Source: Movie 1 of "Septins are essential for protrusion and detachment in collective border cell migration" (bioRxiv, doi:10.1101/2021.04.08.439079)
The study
The authors study border cells, a small group of follicle cells in the Drosophila egg chamber consisting of outer motile cells around two non-motile polar cells. They use RNAi to reduce individual septins, which are filament-forming GTPases, and compare these clusters with controls in fixed tissue and by live imaging.

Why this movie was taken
It is the control for live imaging of septin knockdown clusters. A stage 9 egg chamber was dissected and filmed in culture medium with insulin and low-melt agarose. There is one greyscale panel, showing a close view of one cluster. The signal is probably LifeActGFP, an F-actin marker driven in the cluster, and the control is probably white RNAi; the text states both for related fixed experiments but not for this movie. The frame interval is not stated, and no clock is printed. The white scale bar is unlabelled; it is probably 5 µm, as in the related stills. The identification rests on the file's caption and order, since the frames carry no genotype label.

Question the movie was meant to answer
How do the shape, outline and position of a control border cell cluster behave over time?

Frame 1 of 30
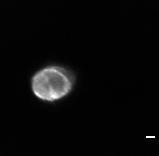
A border cell cluster is a small group of follicle cells that travels as one unit: motile outer cells carry two non-motile polar cells between the much larger nurse cells to the oocyte. From other work, polar cells recruit the outer cells through JAK/STAT signalling, and guidance cues from the oocyte, read by the receptors PVR and EGFR, bias Rac-driven actin protrusion toward the front (PMC9556596). Actomyosin around the shared outer edge holds the group compact, while E-cadherin links the cells to each other and grips the nurse cells. Septins assemble at membranes and can bind actin and myosin, so losing them could alter the cortex or the protrusions; this control shows the normal behaviour.

Here the cluster is compact and rounded, about 22 by 26 µm including a faint fringe, if the bar is 5 µm. F-actin, probably reported by LifeActGFP, forms a nearly continuous rim, as expected of a cortex under shared tension. It is densest where an internal band, probably a cell–cell contact, meets the edge. No long protrusion is visible; the faint fringe along one side could be a thin lamella or an out-of-focus cell. The nurse cells are unlabelled, so one frame cannot give the direction of travel.

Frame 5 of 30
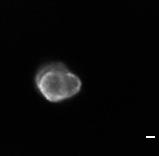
The cluster has begun to shift and lengthen: one outer cell now bulges from one end, moving that edge about 3.5 µm, while the opposite edge has followed by about 2 µm, if the bar is 5 µm. That end is probably the front, though later frames must confirm it. It first put out a short, dim projection with a denser F-actin tip at the fringe, lost within a frame. It then narrowed to a second short point, which broadened into a rounded lobe with its own F-actin rim, so the lobe is more likely a cell body moving forward than a sustained thin protrusion.

F-actin became densest along the opposite edge and, although it has eased, is still denser there than at the front. Actomyosin contraction at the rear could do this, but myosin is not imaged.

The internal bands and dark cell interiors change position from frame to frame, so the cells may be rearranging or tumbling, although focal drift would look similar. A broad, blurred cap now lies along the flank and rear, which suggests out-of-focus cells. The brief tipped projection means the earlier fringe could also have included a thin lamella. The group stays cohesive throughout.

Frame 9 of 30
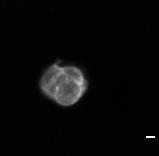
The cluster rounds up again while its cells change places, consistent with tumbling during a slow advance. The lobe that bulged ahead merges back into the outline. The large dark-centred cell that sat at the rear shifts steadily forward by about 7 µm (if the bar is 5 µm), while the group moves only about 3 µm. Cells of the blurred cap gain distinct F-actin edges, supporting the out-of-focus-cell reading, though a change of focal plane could contribute to the apparent rearrangement.

F-actin along the already dense rear edge flares once more, then drops. That edge moves inward by less than 2 µm at the next step, much as it does in neighbouring steps, so the flare is not followed by a distinct pull and gives only weak support for local actomyosin contraction. F-actin then concentrates along the leading flank and finally at a spot where two outer cells appear to meet the edge, probably a junction.

A small, faint projection now extends from the side, away from the direction of drift, perhaps a brief exploratory protrusion. The cells stay together.

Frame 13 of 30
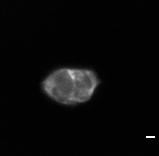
The cluster loosens into lobes, then stretches along its axis of advance and becomes smooth again. At the F-actin spot from the last note, a notch opens between two bulging outer cells, supporting the junction reading. One of them, probably the large dark-centred cell, pushes ahead with a small spike near the notch. The notch then closes, and a shallow dip in the opposite flank fills last. The front moves 6–7 µm, mostly in two steps as this cell pushes ahead, and the rear only about 1 µm (if the bar is 5 µm), so most of the advance is elongation.

F-actin flares at another cell–cell cleft, then persists as a band reaching inward from the edge as the outline evens out. Actomyosin pulling neighbours together could explain this, though a contact turning into focus would look similar. The earlier side projection vanishes within a frame, so it was brief or left focus. A short point now tips the front, but no long protrusion is sustained. The cells remain attached throughout.

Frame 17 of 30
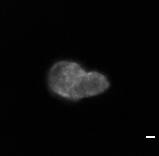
The cluster splits its outline into a leading lobe and a larger rear group, while staying joined by a broad neck. A lead cell probably extends first: the short point noted earlier becomes a broad, F-actin-rich taper and the front gains about 5 µm (if the bar is 5 µm), then nearly stops. The taper then blunts and fills into a rounded lobe with a dark centre, as if the cell body followed its protrusion. The rear advances about 3.5 µm, mostly in the second half, so the cluster is longest, about 37 µm, while the taper is out and then shortens slightly to about 35 µm.

The F-actin band at the cleft shortens into a compact spot at the edge, and the outline then folds sharply inward beside a similar spot that fades while the cleft remains. This order fits actomyosin contraction at a junction between outer cells. However, the fold lies 4–5 µm ahead of where the spot was one frame before, so it may be another contact; a nurse cell pressing in, or the rear cells swinging outward, could also make the notch. The rear group does bulge sideways by about 4 µm. Its internal bands blur, so rotation and focal drift remain hard to separate.

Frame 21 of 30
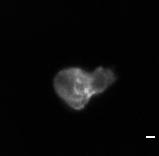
The lead cell sends out the movie's clearest protrusion so far. A thin, F-actin-tipped finger, roughly 5 µm long if the bar is 5 µm, appears from its front corner, broadens at the base, then blunts into a dim, lobed front. The cell's dark centre moves about 5 µm forward over the interval, mainly as the finger forms and widens. This fits Rac-driven protrusion with the body following, although the late dimming could mean the front is leaving focus.

Behind it, an outer cell bulges from the flank, briefly forms a small spike and rounds into a lobe. The old notch nearly flattens, then reopens as a second cleft deepens opposite. F-actin first lines the lead cell's flank near this second cleft, and later concentrates at the cleft and on contacts leading inward. Actomyosin tension may hold the cells together there, but newly focused contacts could also brighten. These contacts outline a small central compartment, possibly a polar cell. The rear gains about 3 µm, and the cluster remains joined.

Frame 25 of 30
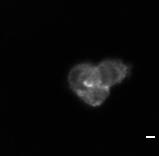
The cluster moves forward as a unit, its rear keeping pace with the front, while the lead cell repeats its protrude-and-fill cycle. A short F-actin-tipped spike at the lead cell's front corner grows into a long, faint finger, the longest so far, then shortens as its base broadens. It ends as a large rounded lobe, so the body probably follows the protrusion again. The rear barely moves at first, so the group stretches to about 40 µm while the finger is out. The rear then advances fastest as the finger shortens, and the group returns to about 35 µm. Front and rear each gain about 8 µm overall (if the bar is 5 µm). Traction by the lead cell, rear contraction or both could explain this.

F-actin marks contacts around the central compartment, converging on a bright meeting point before narrowing to a crescent along one side. The compartment stays enclosed as its neighbours advance, which strengthens the polar-cell reading without proving it. The crescent may reflect contact remodelling or focal drift. The flank cell also moves forward, and the clefts persist without separation.

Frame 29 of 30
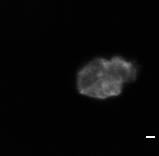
The cluster stretches between both ends to its greatest length, about 41 µm (if the bar is 5 µm), then pulls its rear in and becomes compact again. The lead cell briefly puts out several thin spikes, and its front edge then fills forward, gaining about 4 µm in all, mostly early. Meanwhile a rear cell tapers about 3 µm backward to an F-actin-tipped point. This could be a tail still gripping nurse cells, or a rearward protrusion. The point then retracts over two frame steps, about 4 µm in the first and 3–4 µm in the second, staying pointed until the end blunts. Adhesion release with actomyosin contraction would fit, as active myosin is enriched at the cluster rear in other work (PMC6718686), though neither is imaged here.

F-actin flares where the flank and rear cells meet the edge, shrinks to a spot, then fades as that edge smooths, again consistent with junctional tension. The flank cell advances about 7 µm and draws closer to the lead cell, so positions within the group are still shifting. The central crescent fades and its compartment becomes untraceable, leaving the polar-cell reading unresolved. The cells remain joined.

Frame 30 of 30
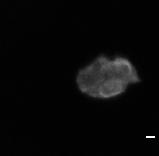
The lead cell starts another forward extension while the rear holds still. Its lower front corner draws out into a short, broad-based point, about 2 µm beyond the previous edge (if the bar is 5 µm). F-actin that was a compact patch at its upper front now forms an arc set back from this edge. The dimmer zone ahead of the arc could be a thin lamella pushing past the cortex, or part of a cell out of focus; one step cannot separate them.

The flank cell rounds up, and its edge F-actin spreads from a spot into a smooth crescent as the nearby dent disappears. Cortical tension could do this, but a focal shift could too. A dim margin on its forward side narrows the cleft below the lead cell without closing it.

Across the movie, this control cluster repeatedly extends, reshapes and compacts while advancing and never separates. Whether septins support that behaviour requires the knockdown movies.

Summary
A border cell cluster migrates as a cohesive group: outer cells probably pull with Rac-driven actin protrusions, E-cadherin links the cells and grips nurse cells, and cortical actomyosin compacts the group (roles known from other work). No time scale is given, so frames serve as times; distances assume a 5 µm bar. At frame 1 the cluster is rounded, about 22 by 26 µm, with a nearly continuous F-actin rim. By frame 9 it drifts forward while its cells change places, although focal drift may contribute. From frames 9 to 17 a lead cell extends and the group lengthens, to about 37 µm at frame 15 and 35 µm at 17. Between frames 17 and 25 the lead cell protrudes and fills twice; front and rear each advance about 11 µm, with a stretch to about 40 µm at frame 23. From frames 25 to 29 a rear cell tapers backward, then retracts over two steps. By frame 30 a new point has formed in front. The rear has advanced about 25 µm and the front about 36 µm, without any cell visibly separating.

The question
The movie answers this partly. This cluster's shape is dynamic: round at frame 1, two-lobed at 17, three-lobed at 25, and more compact but elongated at 30. Its outline alternates between smooth edges, clefts and short-lived protrusions, mostly at the front but also at the side (frame 9) and rear (before 29). Its in-plane area grows by about 40%, so the cluster spreads or more of it enters focus. Its position shifts in one direction, with front and rear often moving at different times. Its centre gains about 0.8 µm per frame up to frame 17 and 1.3 µm after, slower while cells change places and faster when protrusions are prominent. This resembles the rotating and running modes described in 3D (PMC5382290). Speed per minute cannot be given without a frame interval, egg chamber drift cannot be excluded because nurse cells are unlabelled, and one focal plane misses part of the outline. One cluster cannot define the control range or show what septins do.

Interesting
1. The front and rear advance out of step: the rear gains about 10 µm by frame 17, then 16 µm by 30, while the front gains 19 µm and then 17 µm. Lead-cell traction may stretch the cluster before the rear releases. Confidence is moderate. Volumetric tracking against labelled nurse cells, with photoactivatable Rac in the lead cell, could test this.

2. F-actin concentrates where outer cells appear to meet the edge, before clefts fold (13–17) or edges smooth (25–29). Junctional actomyosin pulses could hold neighbours together during rearrangement. Confidence is low, because contacts may turn into focus and the spot at the fold may not be the earlier one. Imaging myosin and E-cadherin together in 3D, then laser-cutting these spots, could test it.

3. A rear cell tapers, then its edge moves forward 7–8 µm over two steps between frames 27 and 29. This could be a gripping tail letting go, or a rearward protrusion collapsing. The retraction is fairly certain, its cause is not. Labelling nurse cell membranes, E-cadherin and myosin, or acutely inhibiting Rho kinase, could distinguish these.

